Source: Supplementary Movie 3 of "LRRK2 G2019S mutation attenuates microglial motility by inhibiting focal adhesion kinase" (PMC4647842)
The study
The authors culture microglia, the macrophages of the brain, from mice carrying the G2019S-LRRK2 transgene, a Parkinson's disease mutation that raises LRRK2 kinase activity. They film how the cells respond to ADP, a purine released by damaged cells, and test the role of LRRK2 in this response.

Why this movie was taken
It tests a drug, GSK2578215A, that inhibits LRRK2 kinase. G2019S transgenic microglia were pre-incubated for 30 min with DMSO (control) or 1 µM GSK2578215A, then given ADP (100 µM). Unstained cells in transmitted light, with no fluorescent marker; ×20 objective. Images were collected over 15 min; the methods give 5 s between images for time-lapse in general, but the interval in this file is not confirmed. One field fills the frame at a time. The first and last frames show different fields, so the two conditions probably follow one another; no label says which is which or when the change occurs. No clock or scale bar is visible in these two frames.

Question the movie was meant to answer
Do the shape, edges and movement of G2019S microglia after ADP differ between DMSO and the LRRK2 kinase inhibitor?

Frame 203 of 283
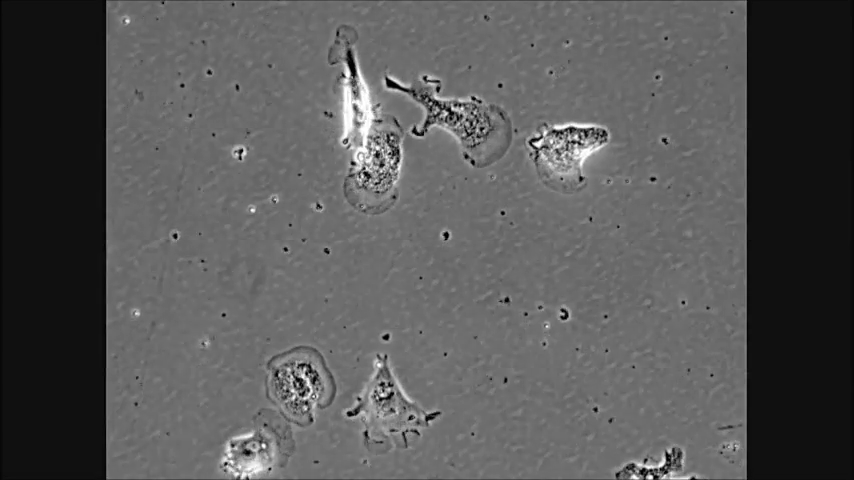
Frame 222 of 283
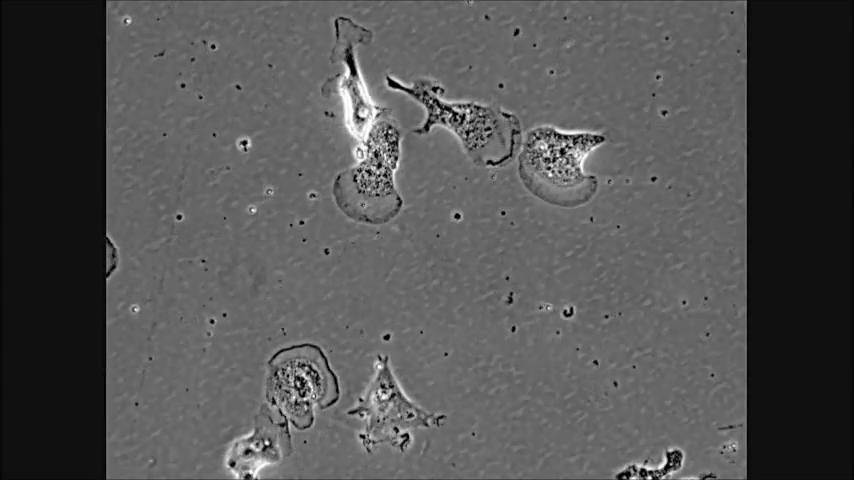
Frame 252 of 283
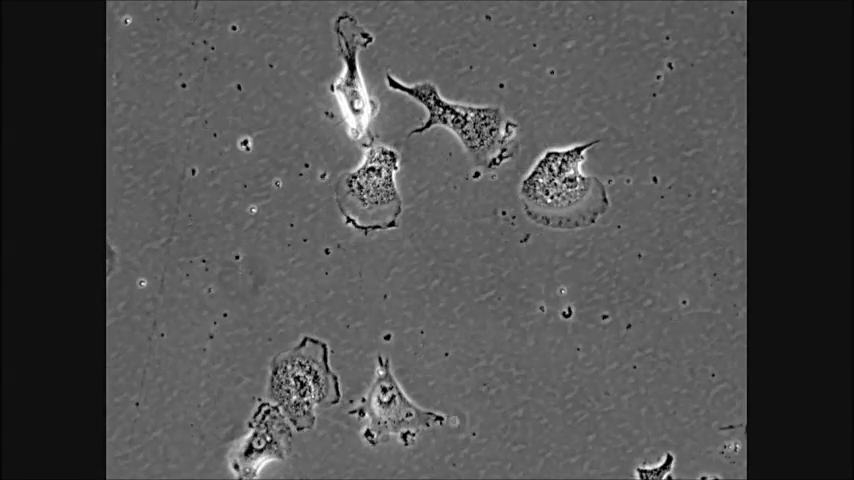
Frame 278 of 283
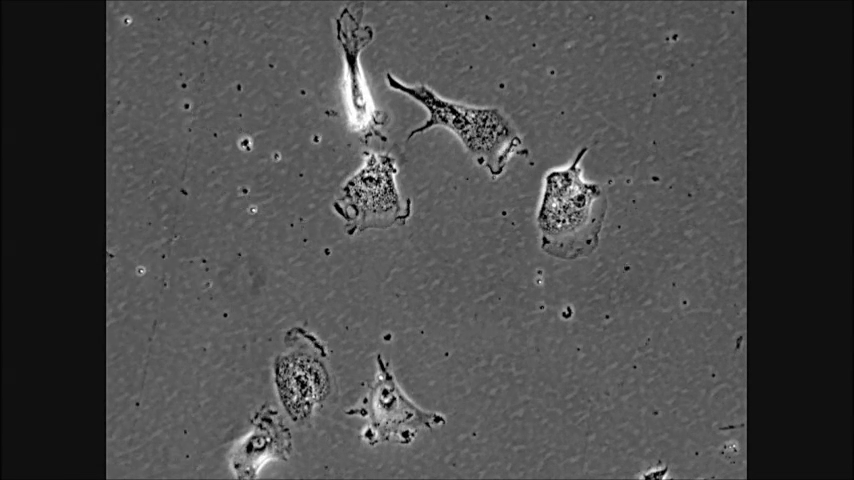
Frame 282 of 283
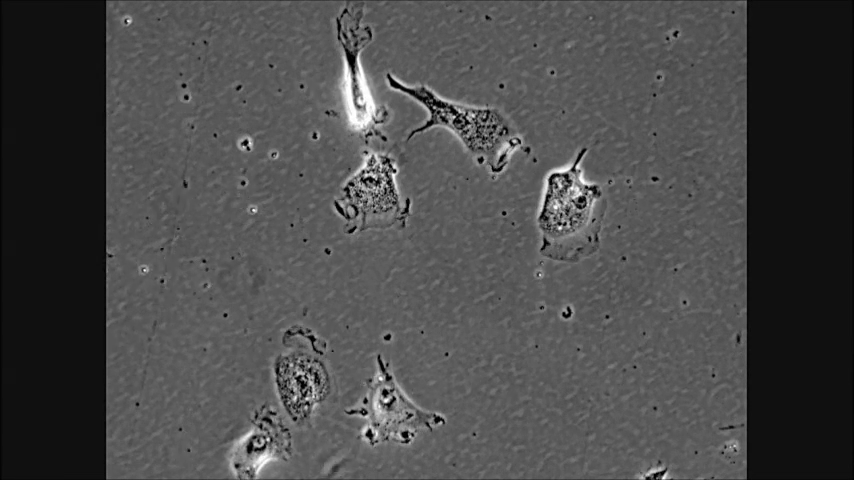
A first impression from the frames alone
The one clearly migrating cell may be swinging around a retained rear anchor. Seen: the cell begins elongated sideways and ends elongated along its direction of advance, with the body well displaced. Its tail tip, however, stays near the cell's original right-hand point, shifts only modestly before about 260 and then seems almost fixed while the body and crescent advance. Inference: part of the displacement read as full front-rear migration may be pivoting and stretching about an adhesion that has not released. LRRK2 inhibition might then be supporting front grip and body advance more than rear release. This weakens the strongest single piece of migration evidence and is testable in the existing movie.

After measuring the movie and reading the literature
Crawling microglial cell keeps its tail tip stuck
In the one drug-treated microglial cell studied that clearly moves, the tip of the tail stays nearly in place while the body crawls on, but the cell is mostly moving and stretching away from that point rather than merely swinging around it.

One inhibitor-treated G2019S microglia clearly travels, and the first reader proposed that it is partly swinging about a rear point that never lets go. This report concerns that one cell. Three deciding tests cannot be made from the file: whether the tail later detaches, whether its tip is an adhesion, and whether the drug matters.

The nearly held rear is real. With drift below 1 px, the faint end of the tail shifts about 7 px, and 2 px or less after frame 249, while the body advances 43 px, roughly 32 µm. The dark part of the tail is less fixed: its end moves about 22 px inward, much of it at about frames 253-256, leaving a fading thread, and then it too stops. The faint thread lies close to the substrate texture in contrast, so the dark end is the safer measure.

The swing is part of the story. The line from anchor to body turns 36-40 degrees. Inner granules turn 16-29 degrees and the body is stretched; a larger mask gives 37. Swinging with the inner-granule rotation would give 26-51% of the displacement; with the largest estimate, 54-62%. In every case the distance to the anchor grows by about half, which a rigid swing cannot produce. Body speed stays at 0.72-0.87 px per frame as the tail thins or slips, so there is no sign of restraint or recoil. I infer ordinary crawling: the flank became the front, the body followed, and the old end was drawn out as a tail.

The drug-specific reading fails its only matched comparison. At the same threshold, two of two DMSO tail ends moved about 20 and 22 px, against about 22 px for this cell, although over a longer window. One drug-free non-Tg cell also keeps its rear while spreading, and a GW5074 cell keeps its tail with a body shift of only 5 px. Three other cells tracked in the inhibitor field barely moved.

The paper prints this cell in Fig 8c as lamellipodia 'followed by cell body movement'. That stands, because the body does move. Its measurements concern the leading edge, and the rear is not discussed in the passages read. Tail stretching before release is established. What remains is a caution: this cell's movement by the end of filming is not a completed migration cycle. Longer films with an adhesion marker, comparing tail-release times in many cells per condition, would settle it.

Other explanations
(1) Swinging explains most of the displacement, in this 1 cell. For: nearly held tip, bearing turn of 36-40 degrees, same turning sense, 54-62% on the 37 degree estimate. Against: 26-51% on the inner-granule estimates, anchor distance up by half. About 15%.
(2) The last speck is a detached retraction fibre or even substrate texture, and the mechanical tail slipped at about 254. For: dark end moves inward, thread fades, threshold is near texture level. Against: dark end then also stops for about 20 frames while the body moves on. Not excluded, about 40%, and compatible with the best explanation since the dark end also remains held.
(3) LRRK2 inhibition favours front grip over rear release. Like-for-like count is against it: at the same threshold the inhibitor cell's dark end moved about 22 px (1 cell, 57 frames) and two DMSO tail ends moved about 22 and 20 px (2 of 2, 105 frames). A drug-free non-Tg cell also keeps its rear. About 5%.
(4) Drift or splice artefact: excluded by; under 2%.

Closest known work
Nearest opened: PMC7463699 (keyword passages). Rat2 fibroblasts; rear retraction needs destabilised rear adhesions, long-lived adhesions stabilise the tail, and some FAK-depleted cells elongate because the tail does not retract. Same: held tail stretching behind an active front. Differs: fibroblasts, FAK loss; here the inhibitor is reported to raise pY397-FAK.
PMC3523968 (opened at keyword passages): model in which the tail stays attached while the front moves, until a critical stress. Same sequence, one-dimensional, no turning.
Left as new: only that this one printed microglial cell had not released its rear by the end, and how much of its displacement is advance versus turning.
Abstracts only: PMC3808352, PMC9630475 (neutrophil uropod retraction defects), PMC10397319 (retraction fibres), PMC6050267, PMC12582641 (rotating keratocyte body), PMC7397110 (LRRK2 and macrophage adhesion genes).

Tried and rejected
Whole-cell centroid and ellipse angle: contaminated by neighbour, halo and lamellipodium. First rigid fit stuck at zero because of a degenerate starting simplex; replaced in a check. Background disc in a check was overrun by the lamellipodium and is not a control. The 37 degree rotation is kept as an upper estimate after inner-granule tracking gave 16-29. Comparing the faint thread (7 px) with DMSO dark tails (20-22 px) was dropped as unlike thresholds. Sideways drift dropped as evidence against swinging. Non-Tg and GW tail tips judged by eye only. Last loop of a check ended in a harmless script error after the values printed.

